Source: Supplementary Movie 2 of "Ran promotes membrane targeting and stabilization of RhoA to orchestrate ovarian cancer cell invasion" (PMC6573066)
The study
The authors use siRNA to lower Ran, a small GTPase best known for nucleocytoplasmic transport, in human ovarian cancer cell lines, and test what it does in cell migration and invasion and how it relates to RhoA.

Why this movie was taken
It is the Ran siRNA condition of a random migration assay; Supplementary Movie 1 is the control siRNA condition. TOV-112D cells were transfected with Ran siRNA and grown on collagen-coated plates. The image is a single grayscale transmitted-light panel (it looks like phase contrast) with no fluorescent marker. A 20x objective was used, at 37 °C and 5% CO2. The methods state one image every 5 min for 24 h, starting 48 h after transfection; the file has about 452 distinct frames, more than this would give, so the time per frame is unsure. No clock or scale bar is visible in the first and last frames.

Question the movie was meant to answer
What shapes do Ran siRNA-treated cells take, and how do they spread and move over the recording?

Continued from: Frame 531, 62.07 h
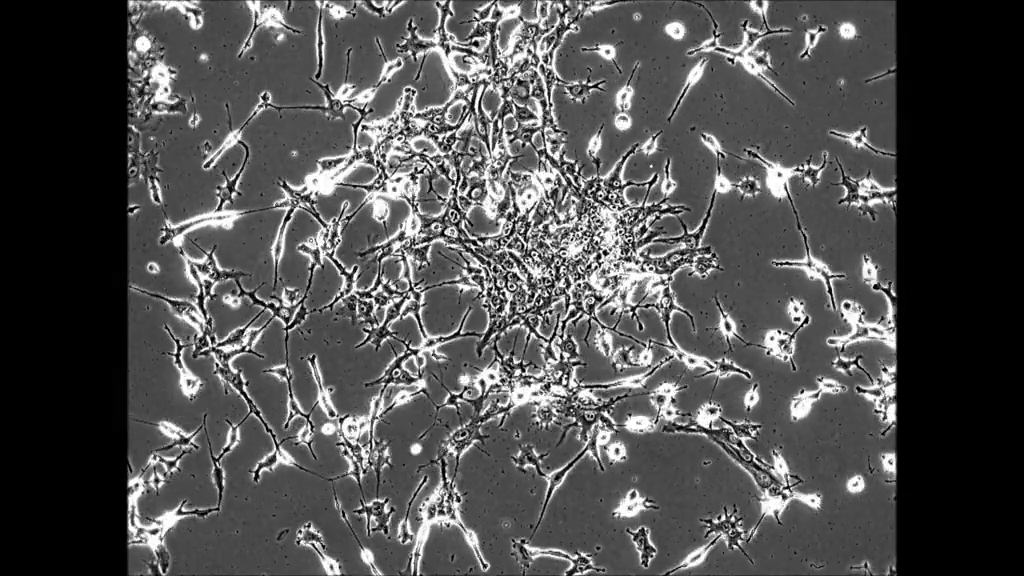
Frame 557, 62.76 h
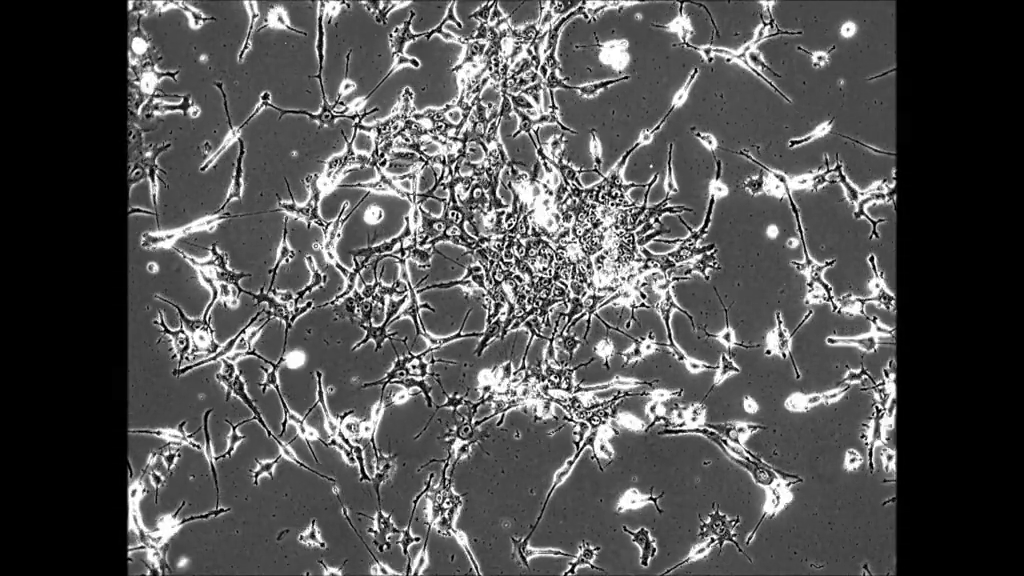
The Ran siRNA-treated cells rebuild multicellular links by extending arms and bringing bodies along them. Off the island's upper right margin, a free spindle and a marginal cell meet within about 15 minutes and stay joined as a straight chain. On the right flank, the star at the foot of the long thread loses its long sideways arm as an elongated cell moves up beside it and a rounded neighbour respreads, so a new branched chain forms there. Contacts probably give arms fresh anchorage, while retraction elsewhere frees cell material to redistribute.

Below, a spindle reshapes into a small three-armed star, its arms reaching out without a dominant front. Beside it, the formerly blebby body now holds long, straight arms that persist, further weakening my death reading, although overlapping cells remain possible. A teardrop-shaped cell nearby keeps its bulk at one end while its link to a branched neighbour draws thinner, consistent with tension on a contact that has not yet released.

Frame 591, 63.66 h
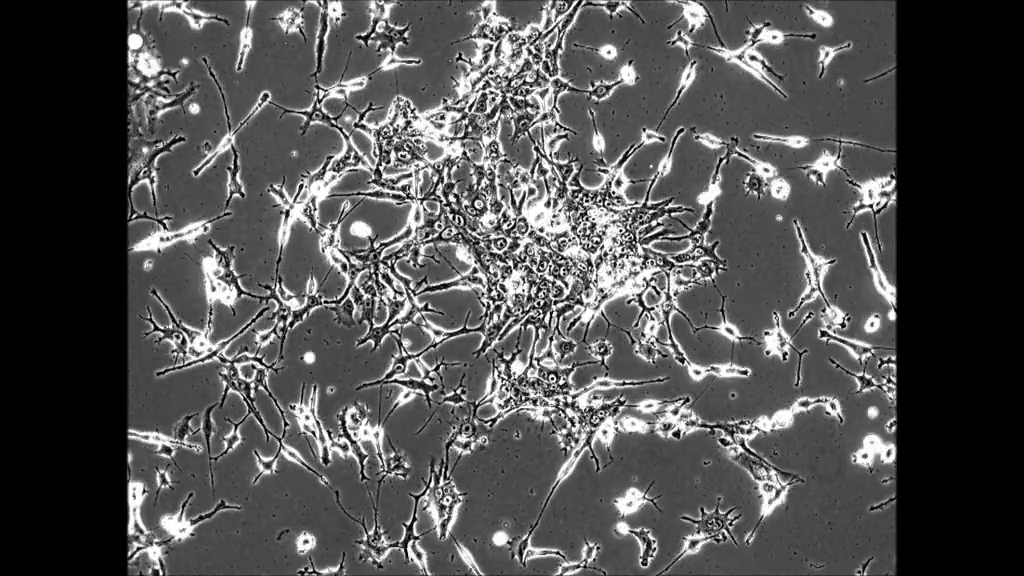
The Ran siRNA-treated cells keep trading attachments, with one long-lived link failing suddenly. On the right flank, the thread between the star and the round pair stays stretched for most of the interval, then lets go at its upper end within about 10 minutes. Its free end draws down into a shorter, thicker arm, as expected if tension, presumably from actomyosin, outlasted adhesion at that end. One round cell stays where the thread had been anchored, beside a spiky disc-shaped neighbour already there, while bright cell material next to it draws away toward the cells above.

Below, the teardrop cell loses its link to the branched neighbour and joins the island's lower-right cluster through an intermediate rounded cell, making a continuous chain in about 45 minutes. The small three-armed star drops its sideways shape and lines up with the arm beside it, so contacts probably orient protrusion as well as anchor it.

The straight chain off the upper margin breaks within roughly 10-20 minutes, so that link was brief.

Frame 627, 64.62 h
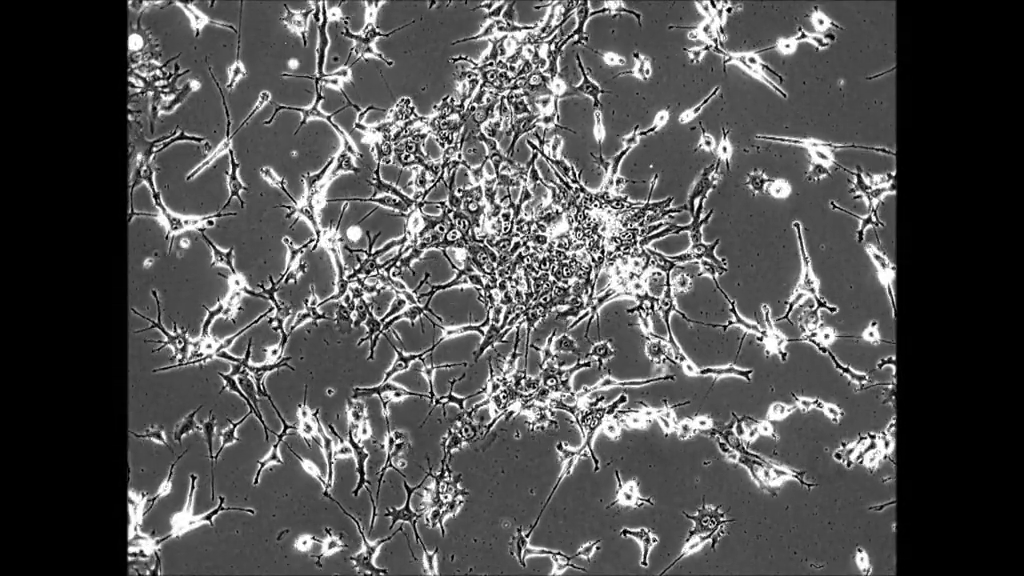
The Ran siRNA-treated cells rebuild the right-flank network by pulling existing cells into line. Off the island's right margin, a star tethered by thin arms closes the gap to a bright, spiky neighbour over about 50 minutes, until the two meet. The forked process beside that neighbour holds until near the end, then disappears within about 10 minutes as a straight link appears toward the cells farther out. Probably the fork's adhesion failed and its material was pulled into the new line of tension.

Just above, a spindle shifts its bulk down toward these cells and opens a forked base, leaving its knobbed upper arm stretched behind: the body moves while the rear stays anchored. On the chain above the island's right margin, a bright, rounded cell flattens along its neighbours within about 20 minutes, so respreading remains quick.

Below, the long chain stays linked but becomes more beaded, consistent with bodies contracting while their contacts hold.

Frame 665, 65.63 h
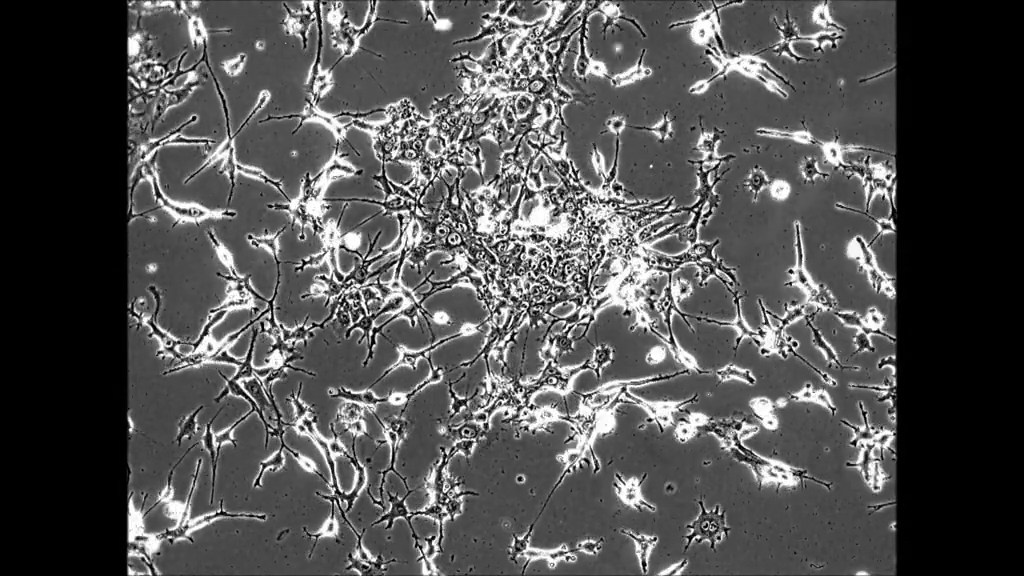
The Ran siRNA-treated cells undergo a round of link failure, with long connections snapping into separate cells that then re-extend. The chain above the island's right margin gives way within about 10 minutes, leaving compact cells that soon form stars. The beaded chain below also breaks into clusters, so its earlier "stays linked" state was temporary, probably because contracting bodies overloaded their contacts. At the island's lower right, a long bent process holds for most of the interval, then abruptly parts into two shorter spindles.

Extension remains quick. The bright, spiky right-flank cell loses its straight outward link but builds a straight, knob-tipped arm in a new direction within roughly 20 minutes. The spindle above spreads its base to join it, while its upper arm stays anchored.

Beside the bent process, a flat, spiky cell becomes a bright ball within about 10 minutes; mitotic entry or reversible rounding both fit. Brighter, rounded bodies also gather inside the island, perhaps from crowding or detachment.

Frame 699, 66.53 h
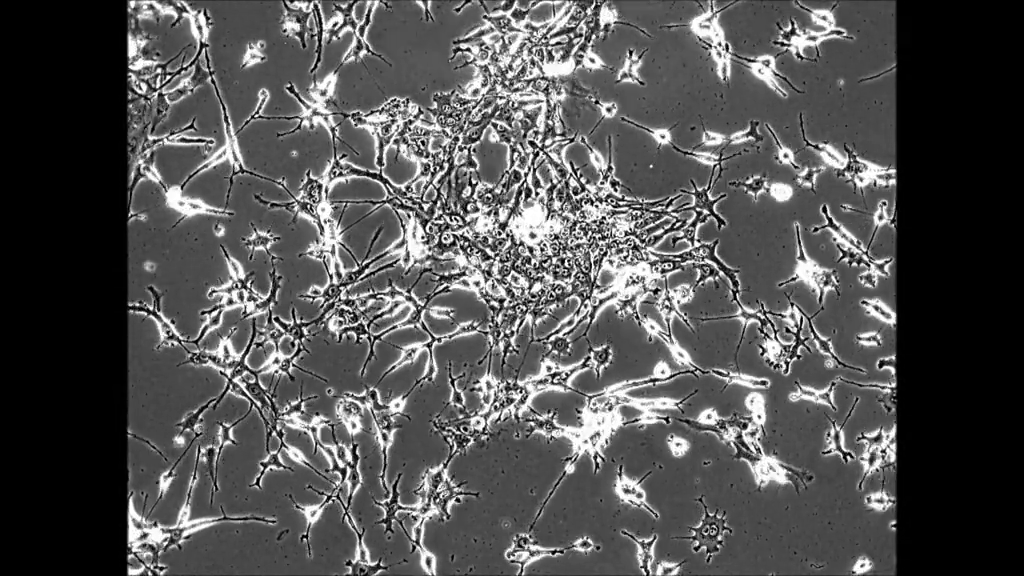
The Ran siRNA-treated cells put tension through the island as well as its outlying chains: near the island's upper half, cells draw into thick strands and clear gaps widen between them, mostly in the second half of the interval. Contraction probably outpulls contacts there, though cells may also be crawling out of the gaps.

On the right flank, the spindle loses its new basal contact within about 10 minutes, opens a fork, then gathers into a compact, bright body. Its upper tip stays anchored throughout, so release is again one-sided. At lower right, a short curved cell instead joins the bent process end to end.

The ball beside that process flattens into a blebby disc within about 20 minutes, then rounds again without visible daughters, favouring reversible rounding over mitosis. Farther below, the many-spiked star barely moves and still holds two nucleus-like bodies side by side. It is the cell whose furrow regressed near 58.7 h, so the binucleate state has lasted about 8 hours; in other cells such failure doubles the genome, though no DNA marker confirms it here.

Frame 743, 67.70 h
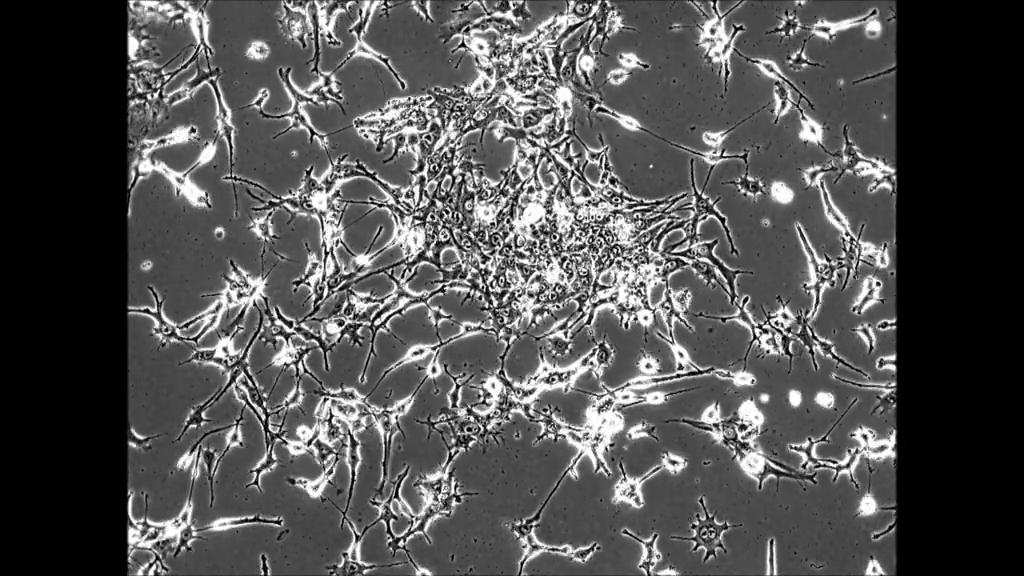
The Ran siRNA-treated cells turn a contracted body back into a spindle by using an anchored tip and a new contact at the other end. On the right flank, the compact cell keeps its upper tip in place, flattens, and sends a lower arm into the spiky cluster below within about 35 minutes. It then stays long and narrow. Tension between two holds probably favours this bipolar form, though the cells could also elongate from within. Its neighbour opens into a three-armed cell, then loses the fork and straightens within roughly 10-20 minutes.

Off the island's upper right margin, a spindle body glides steadily inward until it sits against the margin, its outer thread drawing out taut behind it: forward movement with slow rear release.

At lower right, a four-armed cell contracts within about an hour and ends among round, bright bodies. Division is possible, but another round body was already beside it. The many-spiked binucleate star stays put with its two nucleus-like bodies in place, while it grows a longer arm toward one side and keeps replacing its shorter spikes, so its adhesion is stable but its protrusions are not.

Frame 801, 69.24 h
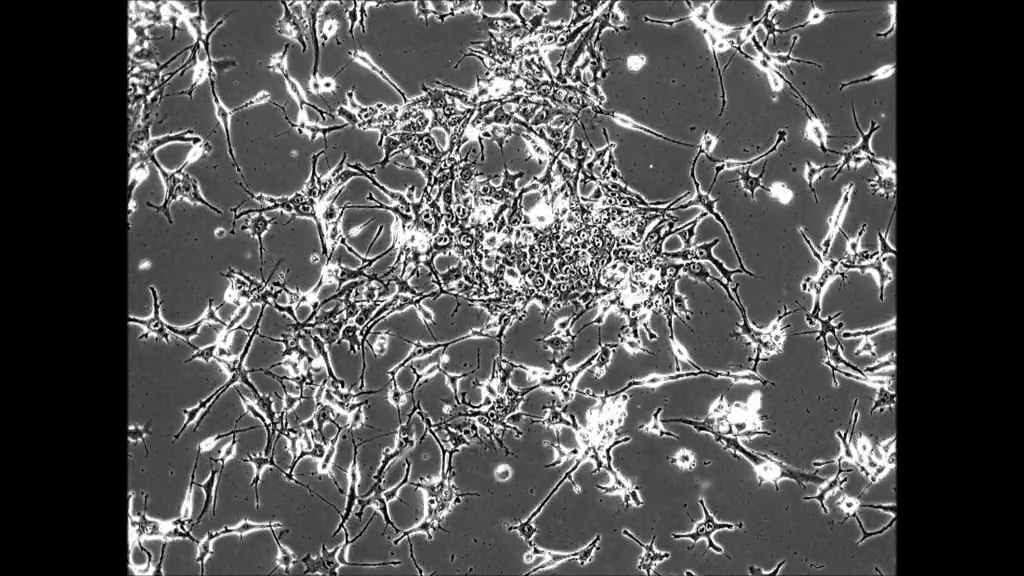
The Ran siRNA-treated cells swap one set of contacts for another as the right-flank spiky cluster splits. Over about 45 minutes its two halves part: the outer half becomes a star held by the spindle above, while the inner half keeps an arm to the island's margin, then draws into a bright, compact body on that link. Contraction probably wins where contacts are weakest, leaving each half tied to its stronger anchorage.

At the bottom, a round cell loses its link to a triangular neighbour within roughly 15 minutes and stays a short-spiked ball, so release is not always followed by quick respreading.

Several rounded bodies move, unevenly, onto the lower-right cluster without visible arms; weakly held cells drifting or blebbing are both possible, so this need not be migration.

The binucleate star remains in place but replaces its fine spikes with about five thicker arms: its protrusions are still remodelling. Its two nucleus-like bodies stay side by side to the end of the interval, tilting a little as the body narrows, so the failed division has not been undone.

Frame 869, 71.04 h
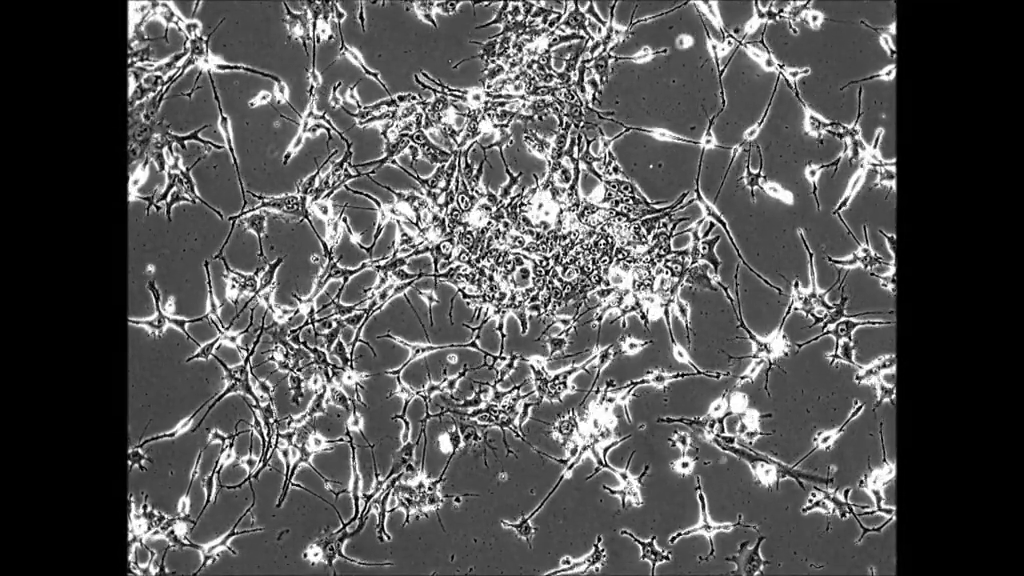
The Ran siRNA-treated cells rebuild a bridge between island and outlying cells, and one cell shows how an anchored tip can steer its body. Off the island's right side, a bright, spiky cell tethered to the margin reaches a branched outer cell within roughly 30-50 minutes, and the link then straightens and stays, consistent with tension on a contact that holds. Higher up, another right-flank cell swaps its sideways arm for a long thread to the cells above.

At lower right, a cell in the crowded outer group keeps its long arm's tip fixed while its body leaves the group, swings sideways and moves partway along that arm to become a spindle. Old contacts probably release while a new lower arm pulls, though the neighbours could also be pushing it out.

The short-spiked ball stays rounded, and a small star moves in beside it. The many-spiked star narrows into a four-armed cross with a longer upper arm, so it redistributes its protrusions without migrating.

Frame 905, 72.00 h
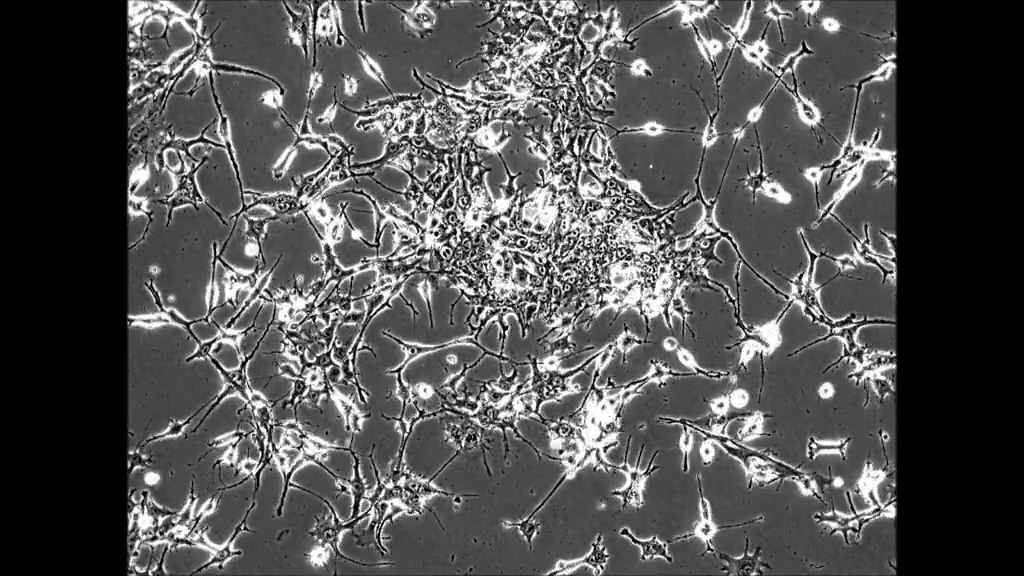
The Ran siRNA-treated cells still slide, anchor and release as the recording ends. At lower right, a spindle lengthens its outer arm while its body draws inward, then contacts the long dark process. Roughly 40 minutes into the interval, both ends let go and it collapses into a compact star. By the end it is a short cell with a forked tip at each end, so contraction is followed quickly by renewed extension in two opposing directions, again without a dominant front.

Below, the former many-spiked star rounds centrally while its thin arms stay out, consistent with cortical contraction outpacing tip release. The island-to-outer-cell bridge persists. Free round bodies appear and shift between frames, probably loosely attached or floating cells, though death cannot be confirmed.

Across the movie, cells remain branched or spindly, with cycles of stretching and release but little net travel and little lasting direction. Control siRNA cells are shorter, more scattered and shift several-fold farther in the same number of images. Weakened or poorly localised RhoA contractility would fit this and the failed cytokinesis, but the movies report neither Ran nor RhoA, so that link needs activity measurements.

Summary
Crawling cells couple actin-driven extension and grip on collagen to actomyosin contraction and rear release. In these Ran siRNA-treated cells all four steps work, but they are poorly coordinated. At 48 h many cells are already spindly or branched around a crowded island. Arms grow, bend and withdraw within tens of minutes, but rear threads often stay anchored and then let go abruptly (about 52.5, 55 and 63.7 h). Cells slide along their own arms or reverse on them (58.6, 61.2 h), and occasionally crawl with a brief fan-shaped front (62.1 h). One cell enters mitosis, furrows and then fails to split (57.9-59.3 h).

Links between cells form, tighten and snap, notably around 56.5 and 65.6 h. Yet by 72 h the outlying cells form a more extensive network, and the share of the field occupied by cells rises steadily from about 42% to 59%. Times are nominal; at 5 min per frame, about 453 frames would last nearly 38 h, making durations about 1.6 times longer.

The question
The movie shows the shapes clearly: bipolar spindles, three- to five-armed stars, thin knob-tipped arms, rounded cells and, mainly in the island, flattened cells. These recur at 48, 55.33, 61.17, 65.63 and 72 h, and single cells switch between them. Cells spread mostly by extending several narrow arms, and move by sliding along arms or between contacts, usually without a lasting front. They remodel more than they travel. Over about 16 nominal minutes, features of the outlying cells shift roughly a quarter as far as those in the control siRNA movie, whose cells are shorter, more scattered and rarely crowded into an island. That contrast assumes equal frame interval and magnification, and cell density differs. The movies do not report Ran knockdown or RhoA, so RhoA's part remains an inference.

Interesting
First, a many-armed star at lower right rounds up for roughly 35-40 minutes on retraction fibres, elongates and narrows into two lobes (58.6 h), then loses its furrow within about 10 minutes and respreads as one cell with two nucleus-like bodies, still paired at 69.2 h. The cell was followed throughout, so I am confident that cytokinesis failed in this cell, but one event gives no rate. RhoA drives the contractile ring in human cells (PMC2680334), so one weakness might underlie both the unretracted arms and the lost furrow; a spindle or chromosome fault is the main alternative. Test with H2B, membrane and RhoA-activity markers, counting binucleate cells in control, knockdown and Ran-rescue cells.

Second, cells reuse their anchored arms as tracks and can turn a former rear into a front (61.2 h). Long-lived tip adhesions may store alternative directions of travel and also guide respreading after rounding. I am fairly sure of the behaviour, unsure of the mechanism. Test with paxillin and RhoA biosensor imaging, traction force measurements and ROCK inhibition.

Third, several bright round cells are separate, weakly held cells that drift onto or off spread neighbours within minutes (49.7, 57.3 h), and can mimic dividing or rounding cells. TOV112D cells depleted of Ran by shRNA round, detach and activate caspase-3 (PMC2964620), so some may be dying. Confidence is high for the drifting, low for death. Test with a caspase reporter and a viability dye.

